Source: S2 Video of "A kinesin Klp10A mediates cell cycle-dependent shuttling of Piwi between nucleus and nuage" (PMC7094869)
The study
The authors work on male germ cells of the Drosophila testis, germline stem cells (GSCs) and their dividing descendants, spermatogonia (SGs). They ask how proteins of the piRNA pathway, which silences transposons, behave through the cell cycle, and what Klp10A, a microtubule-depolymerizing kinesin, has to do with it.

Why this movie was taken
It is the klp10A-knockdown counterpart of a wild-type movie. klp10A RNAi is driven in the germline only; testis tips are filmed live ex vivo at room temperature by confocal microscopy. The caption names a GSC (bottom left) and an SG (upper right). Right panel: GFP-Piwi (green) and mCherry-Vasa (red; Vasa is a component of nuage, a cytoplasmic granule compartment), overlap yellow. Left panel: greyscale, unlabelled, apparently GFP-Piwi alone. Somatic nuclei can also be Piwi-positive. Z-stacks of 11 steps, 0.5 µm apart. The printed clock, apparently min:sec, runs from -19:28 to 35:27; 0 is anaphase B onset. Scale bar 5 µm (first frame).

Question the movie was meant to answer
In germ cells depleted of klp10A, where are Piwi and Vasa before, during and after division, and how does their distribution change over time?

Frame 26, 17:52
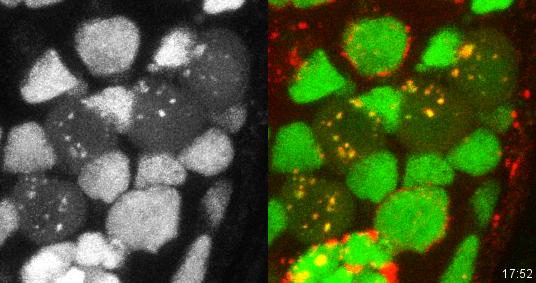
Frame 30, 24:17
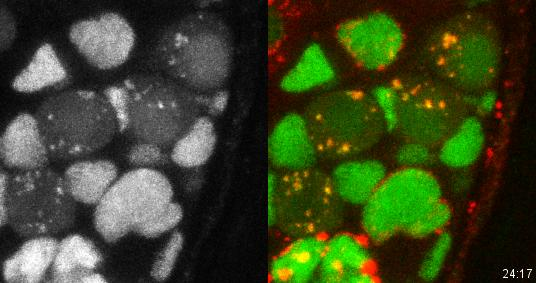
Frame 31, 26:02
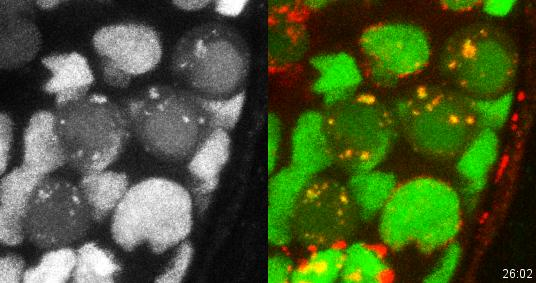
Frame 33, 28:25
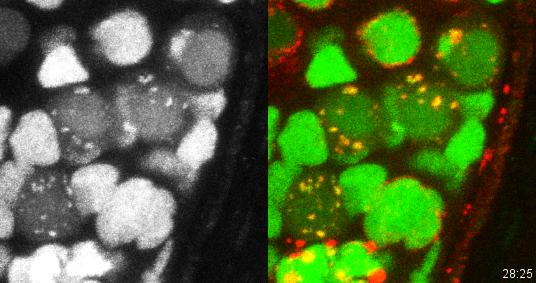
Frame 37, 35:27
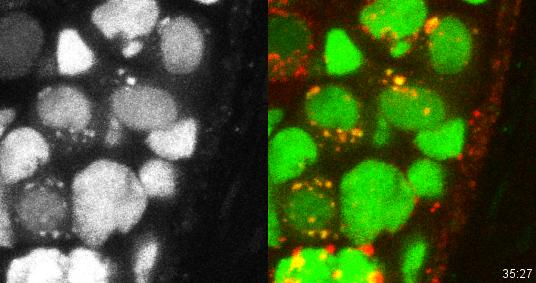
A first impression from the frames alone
Two Piwi pools recover at different speeds: the diffuse pool moves to nuclei while granule Piwi lingers. Seen: from 17:52 to 35:27 the daughter nuclei fill with Piwi and the surrounding cytoplasm darkens. Several Vasa granules, including a bright pair beside the near SG daughter at 35:27, still hold Piwi. By the notes' estimate, granule Piwi relative to Vasa falls only to about 60 percent of its value before division. Known from the study's wild-type SG movie as described in the notes: granules there have lost nearly all Piwi by 28:39. Inference: import draws mainly on free Piwi, while granule Piwi exchanges slowly or is retained. Klp10A would then be needed for unloading nuage after mitosis rather than for mixing or import. Klp10A might do this directly, through microtubules, or through an indirect effect of the long mitosis.

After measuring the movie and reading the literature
Piwi refills nuclei while granules keep theirs
In one film of fly germ cells lacking the kinesin Klp10A, all four daughter nuclei refill with the protein Piwi while cytoplasmic granules keep more than half of theirs, which the source paper already reports as failed release from granules; nuclear refilling is also late.

What could not be tested comes first: nothing here follows individual Piwi molecules, so where imported Piwi comes from, how fast granules exchange it, and whether Klp10A acts directly all remain open.

During division Piwi leaves the nucleus, spreads through the germ cell and joins nuage, the granules marked by Vasa. In this klp10A-RNAi movie, granule Piwi relative to Vasa was 0.68-0.78 before anaphase, 0.49 at its lowest and 0.57-0.63 at 28-35 min. It stayed above half in 4 of 4 daughters, while it fell below half in 4 of 4 wild-type spermatogonial daughters by about 21 min. Late values for the two spermatogonial daughters often rest on a single measurable granule. Vasa granules of a neighbouring cell show almost no green, so leakage is not the cause. Nuclear Piwi rose in 4 of 4 daughters; cytoplasm dimmed in 3 of 4. So the reader's observation holds for these cells.

The interpretation holds only in part. Granules contain a minority of in-plane Piwi, making diffuse Piwi the likely source for the nuclei. But import is not spared. Nuclei reached twice the cytoplasmic level at 16-20 min in wild type and at 21, 26 and 28 min, or not at all, in the knockdown; the result depends partly on the ring and threshold chosen and on the later GSC clock. The paper's printed knockdown pair in S10 keeps its granules for 80 min with no clear nuclear filling, its G1 cells in S8 have dark nuclei, and nuclear Piwi is lower in S12. Unloading and refilling are both late, so 'unloading rather than import' is not supported.

I also asked whether wild-type nuclei fill before granules empty. They do in 3 of 4 daughters, by 2-6 min, and not in the fourth. In a wild-type GSC granules stay bright to about 32 min, so late granules alone do not mark the knockdown. Knockdown granules may also be richer in Piwi before division, though the wild-type GSC overlaps.

The main result belongs to the source paper: the text, Fig 5B from this movie, Fig 4G, counts in S10 and S11, including a cell with both nuclear and nuage Piwi. The authors' letter says a subset is nicely nuclear. What remains is quantification: retention per granule, pool sizes and refilling times, from one movie per genotype. Searches found no other account of this step; the nearest opened paper outside it measured mobility of other nuage proteins in ovaries.

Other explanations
1. Bleed-through or overlying nuclear/cyst-cell Piwi: about 4%. Against: in-movie controls, discrete granules in dark cytoplasm. The cluster near the far SG may be contaminated.
2. Slower rather than blocked release: about 40%. For: decline to 0.49 at 24-26 min; wild-type GSC bright to about 32 min. Against: 8 of 10 filmed knockdown cells keep nuage Piwi at 80 min, 0 of 8 controls at 60 min (S10B).
3. Granules over-loaded before division: about 20% as a contributor. For: granule/diffuse Piwi median 0.93-1.50 in the knockdown versus 0.42-1.00 in S1; S3, in anaphase, overlaps at 0.73-1.31. Against: paper says nuage unperturbed until anaphase. One movie each.
4. General delay of mitotic exit or nuclear import: about 25%. For: late refilling, S10A. Against: similar S- and M-phase frequencies, retention in interphase cells (S11).
5. Exposure, bleaching, depth: explains different absolute ratios (0.72 versus 0.29 before division), not the within-movie loss in wild type; wild-type somatic nuclei, partly saturated at first, dim about 20-30%.

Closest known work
PMC7094869 (source, opened): same finding in the same movie. Left as new: only numbers - per-granule retention, rough pool sizes, refilling times.
PMC7577429 (opened): correction of links.
PMC10412688 (opened around FRAP/Piwi): nuage proteins Vas and Spn-E differ in mobility by FRAP, in ovaries; no Piwi FRAP or mitotic exit in the passages read.
PMC12925329 (opened around keywords): sea urchin Vasa, TDRD and Piwi on spindles; no post-mitotic unloading in the passages read.
PMC7147112, PMC5829501 (abstracts only): microtubule forces disassemble centrosomes at mitotic exit; an analogy. Searches: checks.

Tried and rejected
My first reading that wild type clearly fills nuclei first and empties granules second: tested per daughter and narrowed to 3 of 4 with short leads. Bleed-through: rejected. Absolute Piwi/Vasa between genotypes: not used, exposure differs. Late low-threshold Vasa spots in S1 pick up nuclear rims, so spots above 60 and the stricter background were used. Radial profiles lose nuclear centres in frames 33-37; unmasked discs used instead. Spot counts in tubulin movies vary with focus; S4 sum fell from 2926 to 1186-1705 while the brightest spots stayed at 164-182, so only persistence is claimed. Over-loading before division: unreplicated.

